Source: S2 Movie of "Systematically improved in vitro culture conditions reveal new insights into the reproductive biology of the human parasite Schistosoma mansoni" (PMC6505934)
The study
The authors test culture media for adult male and female worms kept outside the host, and examine female sexual development, egg laying and the quality of the eggs.

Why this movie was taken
It is part of checking eggs laid in culture. It films miracidia (the larvae released from schistosome eggs) hatched from eggs laid on day 20 by adult worms kept in vitro. The medium is taken from the text to be ABC169 (base medium BM169 plus ascorbic acid, red blood cells and a cholesterol concentrate); the caption does not name it. In the paper's hatching method, collected eggs were kept 7 days at 37°C, then put in artificial pond water under light and watched by light microscopy. The movie is a single greyscale view with no stain or fluorescent marker mentioned. No clock, scale bar or labels are visible in the first and last frames; frame interval and scale are not given. The file has 1083 frames.

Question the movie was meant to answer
What do the larvae hatched from these eggs look like, and what, if any, movement do they show?

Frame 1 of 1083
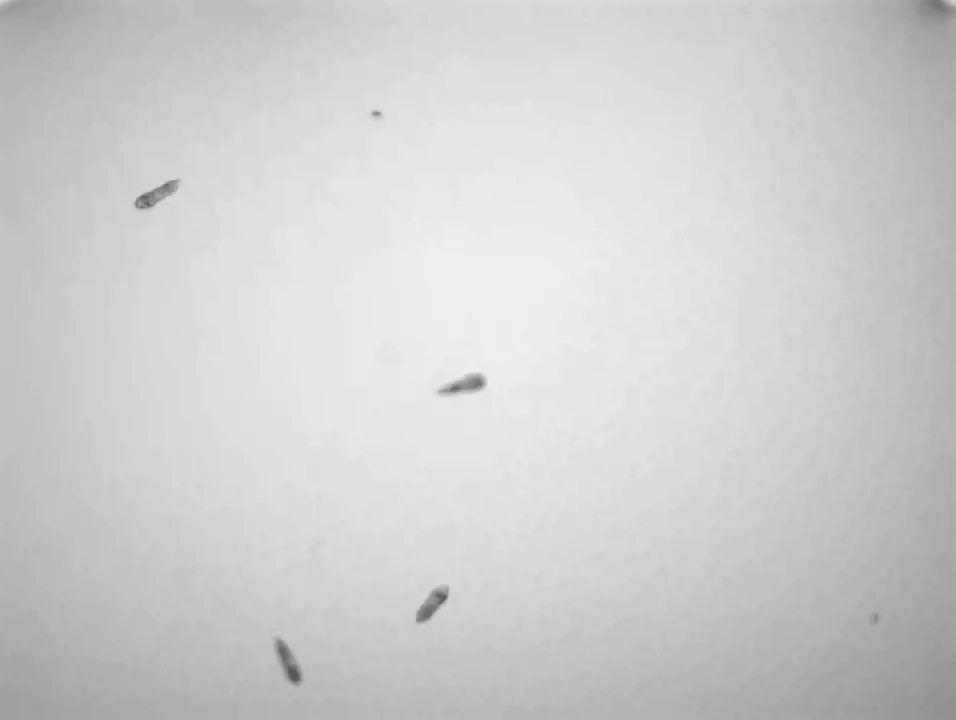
Four schistosome miracidia lie free in the water, each an elongated body with no eggshell around it, so eggs laid on day 20 of culture have supported embryos through to hatching. In one still I cannot say whether they swim.

From other work, a miracidium is a non-feeding larva that lives for hours on stored glycogen while it seeks a *Biomphalaria* snail. Plates of ciliated epidermal cells drive swimming, the muscle layers beneath them bend and shorten the body, and a central neural mass coordinates steering. Apical and lateral glands open at the front end and help penetration, flame cells handle water balance, and stem-like germinal cells will found the sporocyst. Dilute water and light promote hatching, which the pond-water step imitates.

The movie therefore tests egg quality at its functional end point: whether the larvae have working cilia, muscle and nerves. Three bodies are fairly slender cylinders with tapered ends, while the central larva is club-shaped, broad at one end and drawn out at the other. That probably reflects muscular contraction, though tilt or defocus could contribute. Denser patches inside some bodies are probably internal tissue such as glands or the neural mass, but cilia and individual organs are not resolved. The larvae are well separated and point in different directions, with no shared heading.

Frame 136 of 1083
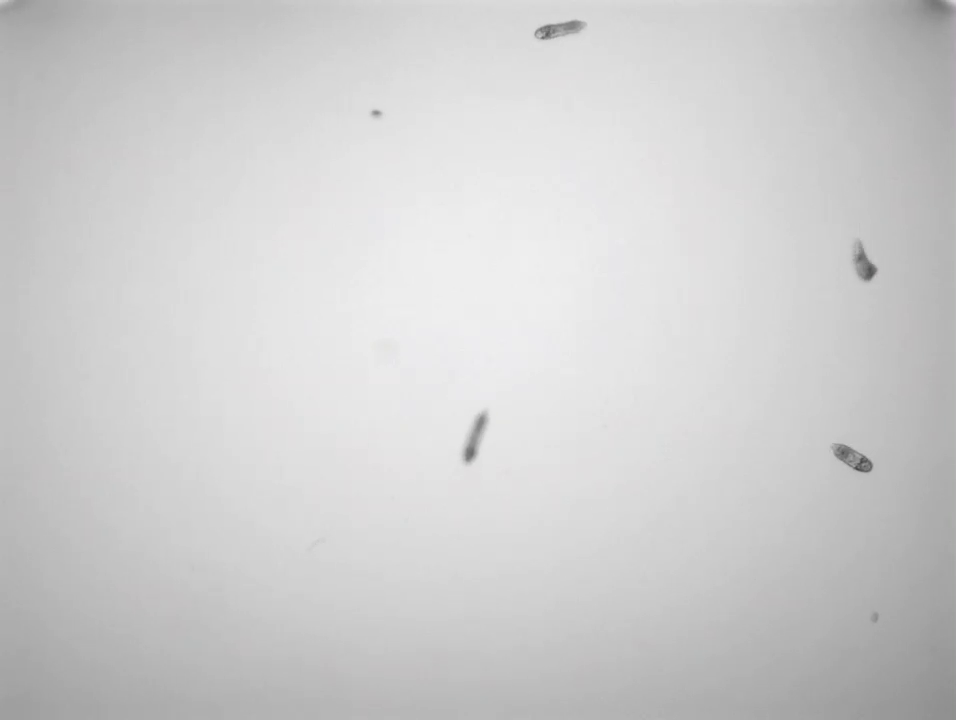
The miracidia are swimming actively, so the day-20 eggs yielded larvae with working locomotion. Drift cannot explain it: at the same moment they head in different directions at different speeds, and the population turns over as some larvae leave the view and others enter. Beating epidermal cilia probably supply the thrust, since cylindrical larvae glide without the body waves that muscle-driven swimming would need. One rocks its axis up and down twice on its way out, an early hint of a weaving or spinning path.

Pace and steering differ between individuals. One larva crosses the upper water in a gentle arc at nearly constant speed, narrow end first, while a newcomer advances at about half that pace, led by a small nipple-like tip that is probably the apical papilla.

The club-shaped larva starts fastest, broad end first, then slows and loops through repeated changes of heading. Its outline shortens to a drop and, near frame 121, to a dark disc, opening again in between. It loses about half its length while widening only modestly, so it is probably pitching toward the viewing axis, though contraction may add. The club returns each time it lies flat and sharp, so tilt alone does not explain that form; sustained contraction or abnormal development remains possible.

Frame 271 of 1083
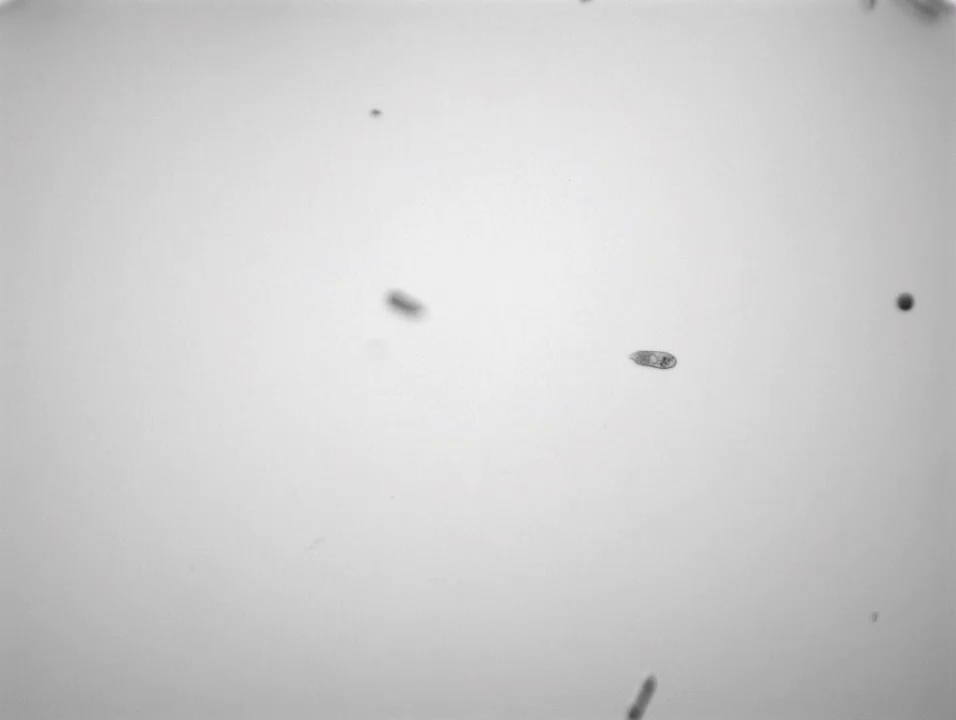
The miracidia keep up directed swimming, each at its own steady pace, which points to sustained ciliary thrust rather than brief bursts of activity. The larva from mid-view weaves out past the upper edge, its heading swinging to either side about every 60 frames, and covers more than two body lengths for each one covered by the papilla-led larva. Another enters from the left just as fast and rocks in the same way, then blurs as it swims out of the focal plane.

The slow larva stays straight, turns gently and keeps its papilla forward. Its internal dark patches and clear areas change arrangement as it advances, probably because it spins about its long axis, though internal movement could contribute.

The club-shaped larva has become the compact, dark body that barely travels from about frame 151. It alternates between a disc and a teardrop whose point sweeps steadily round in one direction, so it is probably upright, seen nearly end-on, and turning. Its sharpness hardly changes over more than 100 frames, whereas the larva from the left blurs within about 60. It is therefore not swimming far in depth; the floor or surface of the water probably holds it while its cilia keep turning it. Contraction could add to the compact shape.

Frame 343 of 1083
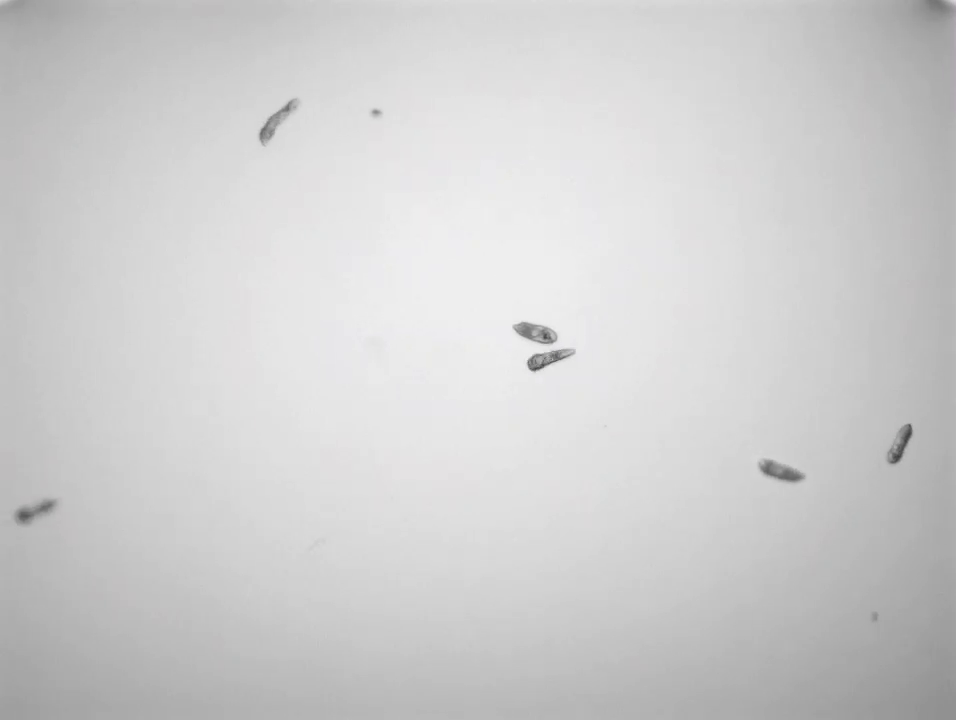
The compact miracidium has resumed fast swimming. Its disc opens into the familiar club, broad end leading, and it covers about seven body lengths to draw alongside the slow larva. This supports the end-on reading: it had been upright, and tipping over, rather than recovery of its cilia, probably set it travelling across the field again. The broad end is therefore probably the front, and the narrowed rear does not prevent strong ciliary thrust.

The larva that had blurred at mid-view passes the slow one without an obvious response and comes into focus as it changes depth. Its axis rocks to either side about every 36 frames at steady speed, as a larva swimming on a helix would look from above. The slow larva keeps its papilla forward and advances only about two and a half body lengths, so the speed difference is persistent.

A larva entering from above bows one way, then the other, and back again while gliding, without losing pace. Body-wall muscle may be bending it, or a lasting bend may be carried round as the larva spins; one view cannot yet separate these. Six larvae are now in view, still without a shared heading.

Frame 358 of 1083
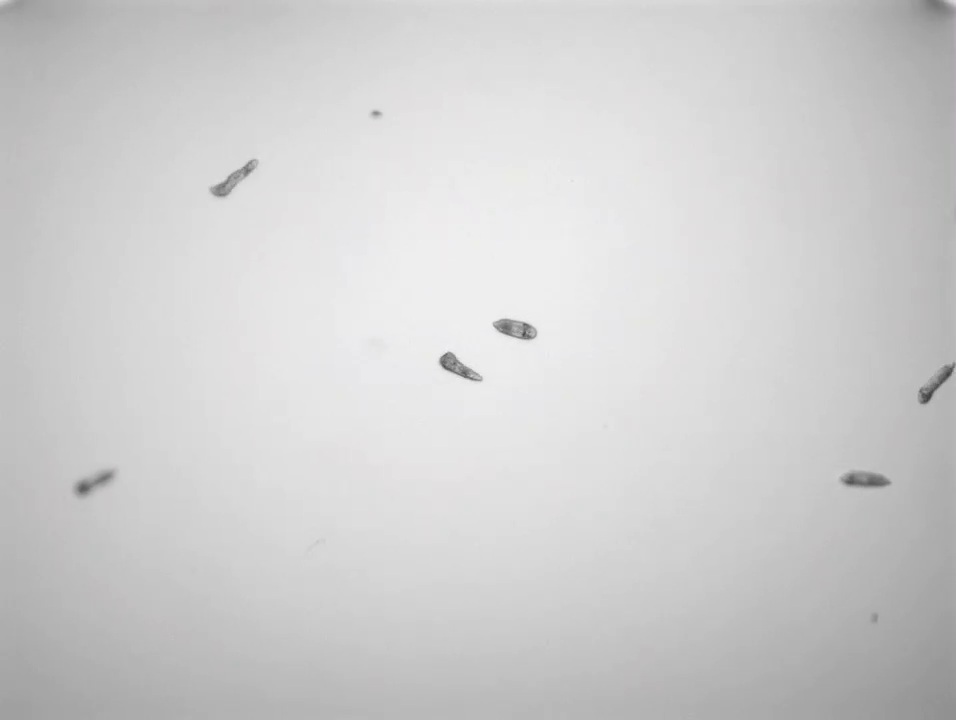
The club-shaped miracidium swings sharply to one side while still swimming, which is good evidence that body bending and ciliary thrust work together. Its broad end swings first, the body bows while the narrow rear still points along the old course, and the rear then falls into line. It turns through roughly 40–50° and still covers about two body lengths. Asymmetric contraction of body-wall muscle probably aims the front while cilia keep pushing, because its body stayed nearly straight through the run just before. The order of events supports the broad end being the front.

The larva above it also flexes, passing from a simple bow to a slightly wavy outline before its front hooks to one side. It went through the same shapes about 36 frames earlier, in step with swings of its heading. A bent body turned by axial spin would do this as readily as muscle. The larva leaving at the right becomes slightly longer, with a narrow leading end, which tilt or muscular extension could each produce.

The papilla-led larva advances only about half a body length and its internal pattern keeps shifting, consistent with slow axial rotation. The close pass leaves its course unchanged.

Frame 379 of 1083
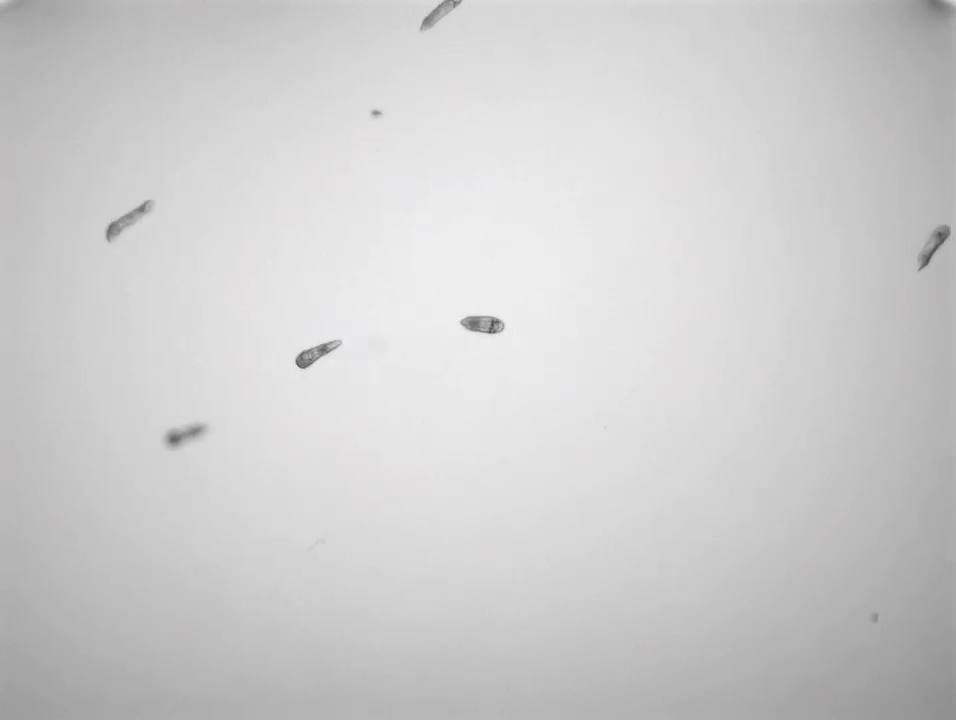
The club-shaped miracidium swings back without losing thrust. Its heading returns through about 65° while it covers roughly three body lengths, so the two bends nearly cancel and it ends less than 20° from the course it held before them. The broad front and bowed, narrow rear point different ways mid-turn, so body-wall muscle probably redirects the front while cilia keep propelling the larva; a brief wobble about the same course fits as well as two separate steering decisions. The papilla-led larva covers less than one body length in the same time, so low ciliary output, rather than a passing steering pause, probably explains its slowness; depth motion could hide some of its travel.

The larva to the left glides about two body lengths as its wavy body straightens, the next step in its regular cycle of shapes. The defocused larva moves narrow end first, unlike the club-shaped one, so outline alone does not identify the front.

Two larvae leave at the right edge, and two others enter, one from above and one from the right, each with a pointed end leading. Continued exchange among six visible larvae shows that swimming is widespread, not limited to one vigorous individual.

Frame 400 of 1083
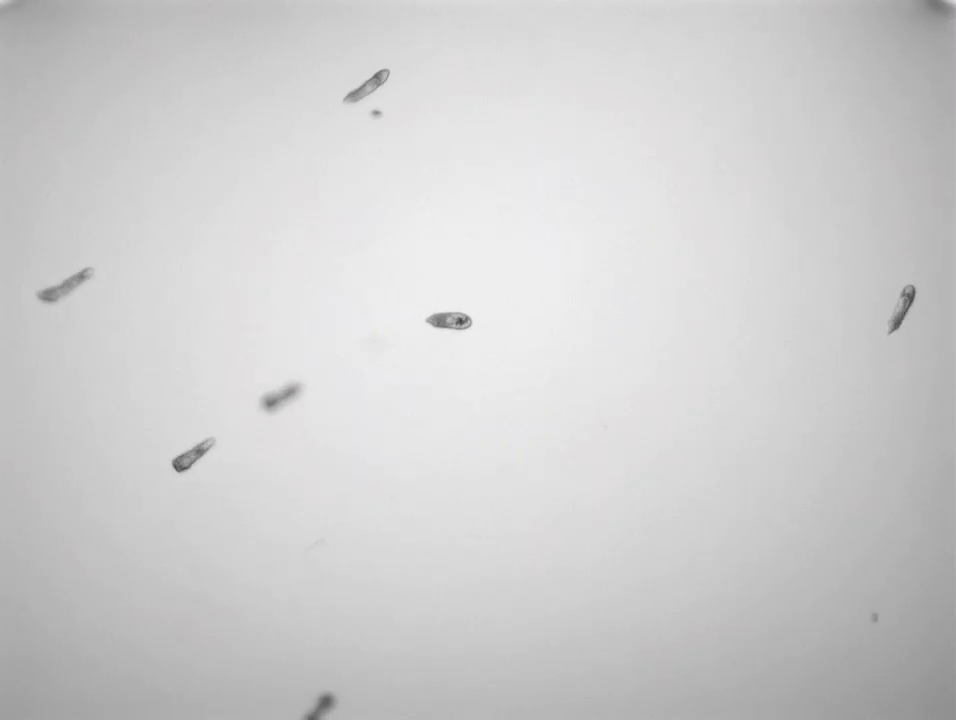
Two miracidia cross at different depths, and neither changes course or visibly slows. The club-shaped larva stays sharp while the other remains defocused, so their overlapping outlines need not mean contact. Neither shows a visible avoidance response.

The club-shaped larva now makes a straight run of about three body lengths, with its body aligned to the course it swung back to. Alternating bends with straight runs could help a larva search water for a snail, though no host cue is given here. Its leading end changes from rounded to blunter, probably through muscular reshaping or rotation.

The larva farther left bows, becomes wavy and straightens again while moving about one and a half body lengths. This is the third time through the same sequence, about 36 frames apart, and each bow comes with a swing of its heading. That regularity favours a bent body carried round by axial spin, although rhythmic muscle contraction remains possible. The papilla-led larva remains slowest, at under one body length, and its internal pattern shifts again.

Both recent arrivals continue pointed end first, and a seventh larva enters from below.

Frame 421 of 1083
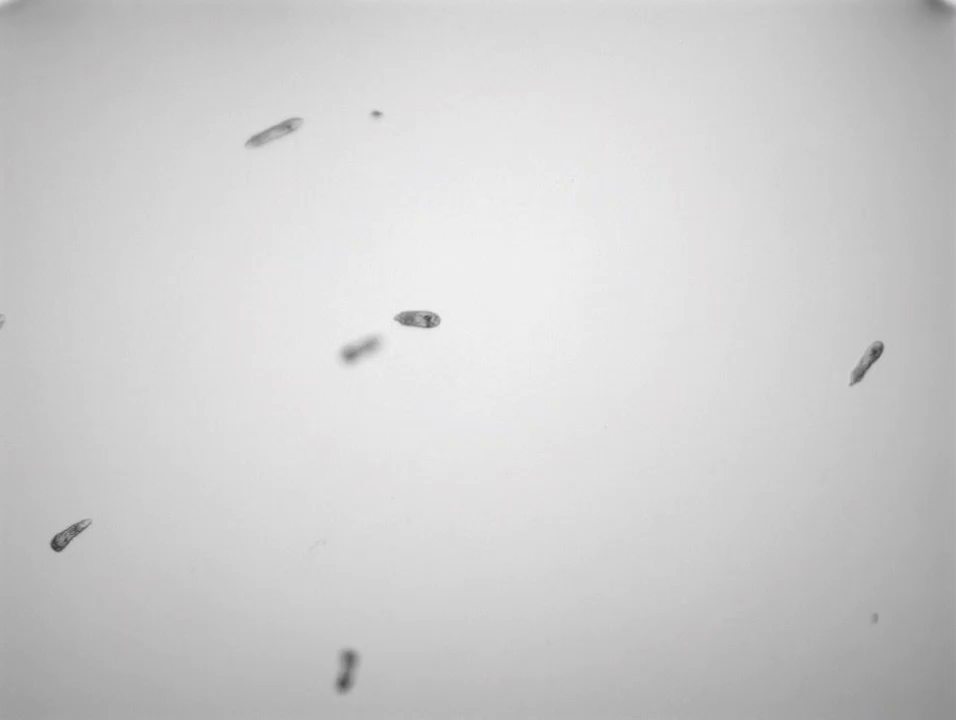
The miracidia are mostly in straight runs, with the cilia holding each course and little bending. The club-shaped larva adds nearly three body lengths to its run, about six since its last turn, with its broad end still leading. Its front alternates between rounded and blunt as the internal pattern shifts, which favours axial rotation of an uneven body over a single muscular reshaping, although repeated contraction could look similar.

Other larvae change direction as they go. The larva that entered from below swings its body axis from oblique to nearly upright while advancing about one body length, so it turns without stopping. The uppermost larva travels almost two body lengths and becomes longer without becoming thinner, so levelling out from a tilt is more likely than stretching of its body wall.

The right-hand larva swims slightly over one body length, pointed tip first, so its pace falls between the fast larvae and the papilla-led one, which covers about two-thirds of a length. Speed therefore looks graded among larvae. The larva at the left edge has almost left the view.

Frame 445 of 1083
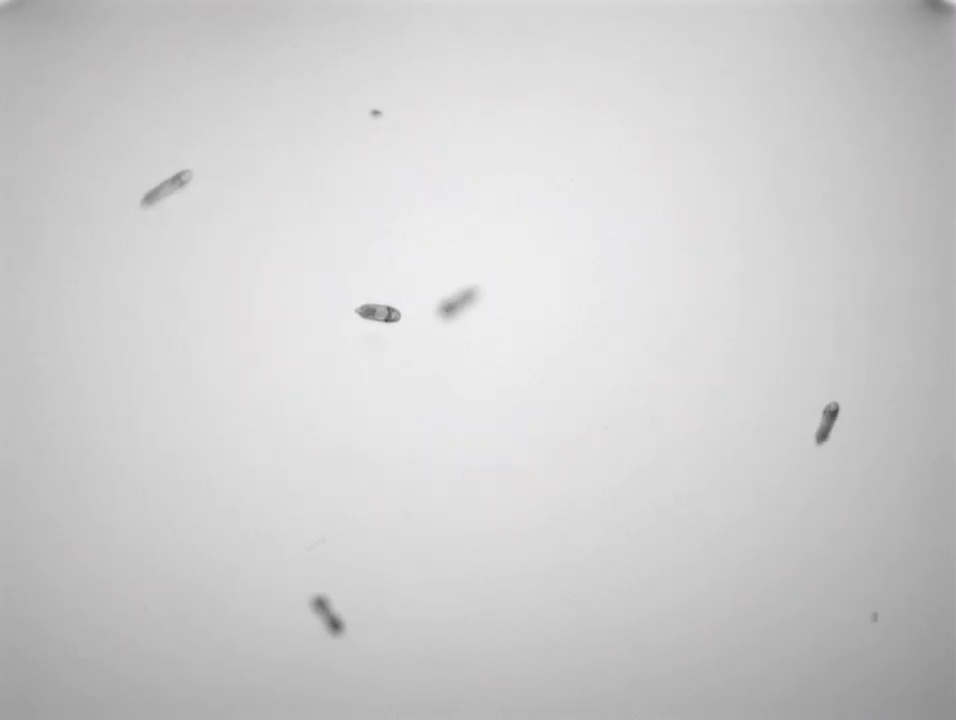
The miracidia keep swimming under steady thrust, and neighbours still do not seem to affect one another's steering. The defocused larva passes over or under the papilla-led one, and both hold course and pace while their outlines overlap. They are at different depths, so this is not a test of contact. The defocused larva covers over two body lengths and the papilla-led one less than one, which strengthens the case for a lasting difference in ciliary output.

The lowest larva continues the turn noted earlier: its axis swings to about 35° past upright while it advances over one body length. This could be steering, from a held muscular bend or uneven ciliary beat, or one half of a slow wobble like the faster rocking of other larvae; defocus hides its body shape. The club-shaped larva ends its straight run with a slight turn, broad end first, and leaves the view.

The uppermost larva keeps its long, slim outline over two body lengths, so it is probably still lying level. Five larvae remain, all moving.

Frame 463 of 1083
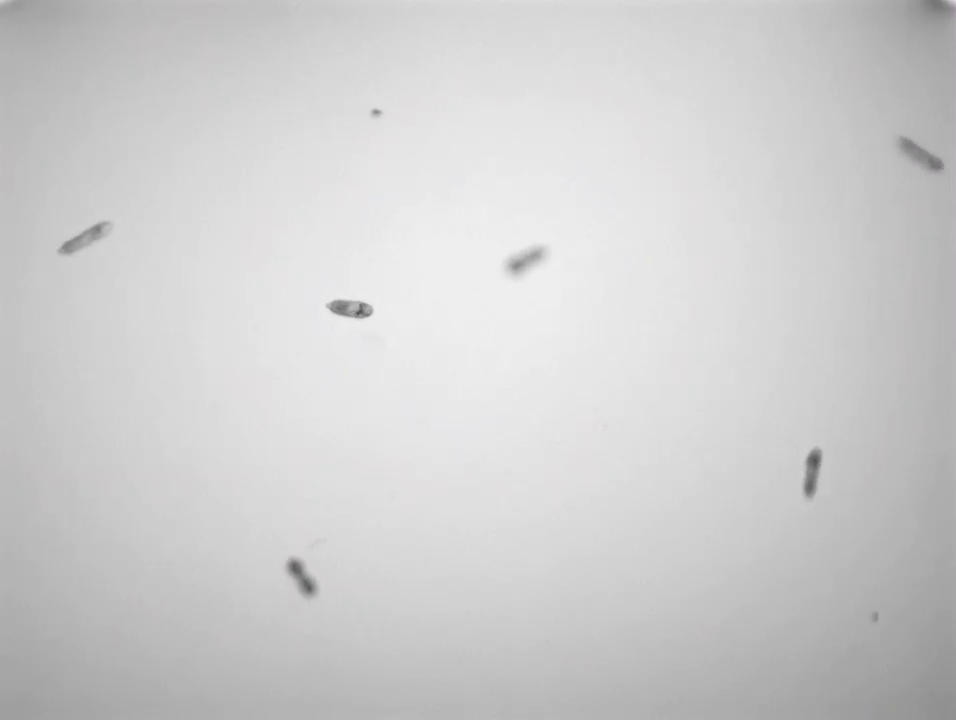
The miracidia keep a steady pace, and most hold nearly straight courses in this short span. The lowest larva has stopped turning and swims about one body length along its own axis with only a few degrees of further rotation. It may have relaxed a muscular bend or rebalanced its ciliary beat, but it may also simply be at the turning point of a side-to-side swing, where its direction changes least. Its narrow waist could be a muscular constriction, but defocus prevents a firm reading.

The uppermost and defocused larvae each cover over one and a half body lengths without obvious bending, as expected of ciliary gliding. The right-hand larva moves about one length, turning slightly. The papilla-led larva covers only about 0.6 of a length, while its rear dark band becomes a lopsided patch, again consistent with slow axial rotation.

A sixth larva enters at the right and its visible body tilts from nearly level to oblique, so it is probably turning as it swims in.

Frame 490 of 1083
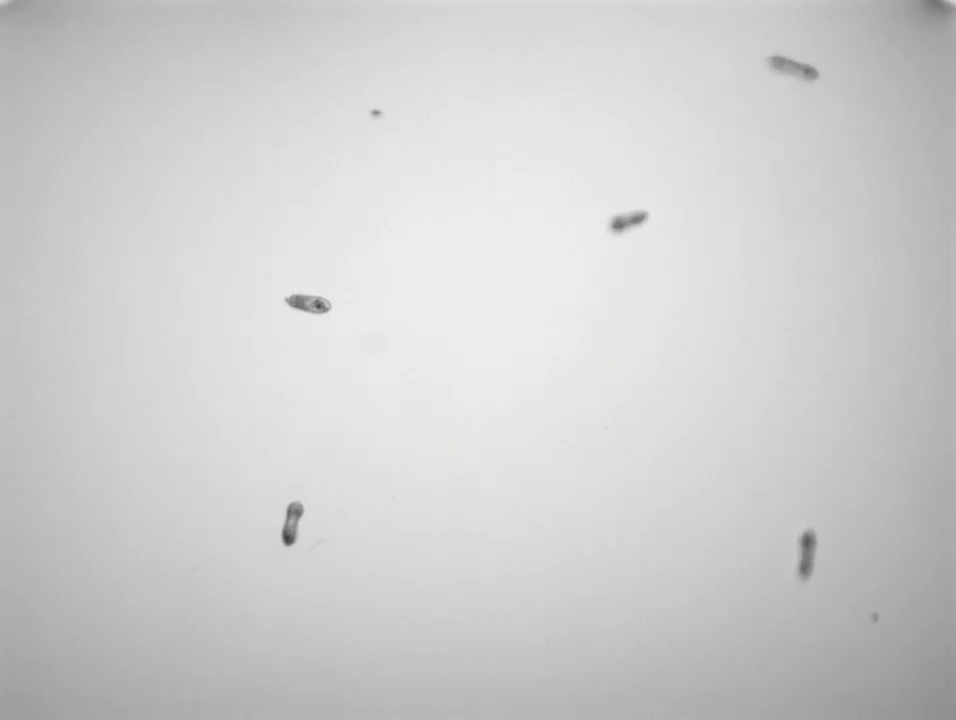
The lowest miracidium swings back the other way, which fits a regular wobble at least as well as separate steering decisions. Its axis turns about 45° back through upright, almost the same amount as its earlier turn, while it advances a little over one body length without losing thrust. A spinning, slightly asymmetric swimmer would do this; a change in muscle tone or in ciliary balance between its two sides could too. Its waist remains as the larva comes into focus, so the narrowing is real and probably a muscular constriction, although abnormal form is possible.

The upper-right larva travels about three body lengths and its heading levels by roughly 20°, with a slight bow during the turn; again it bends without losing thrust. The defocused larva covers about two and a half lengths, and the right-hand larva about one and a half with hardly any turning. The papilla-led larva advances about 0.9 of a length, the same slow pace as before once the longer interval is considered, which fits steady but weak ciliary propulsion. The upper-left larva swims out of view, leaving five.

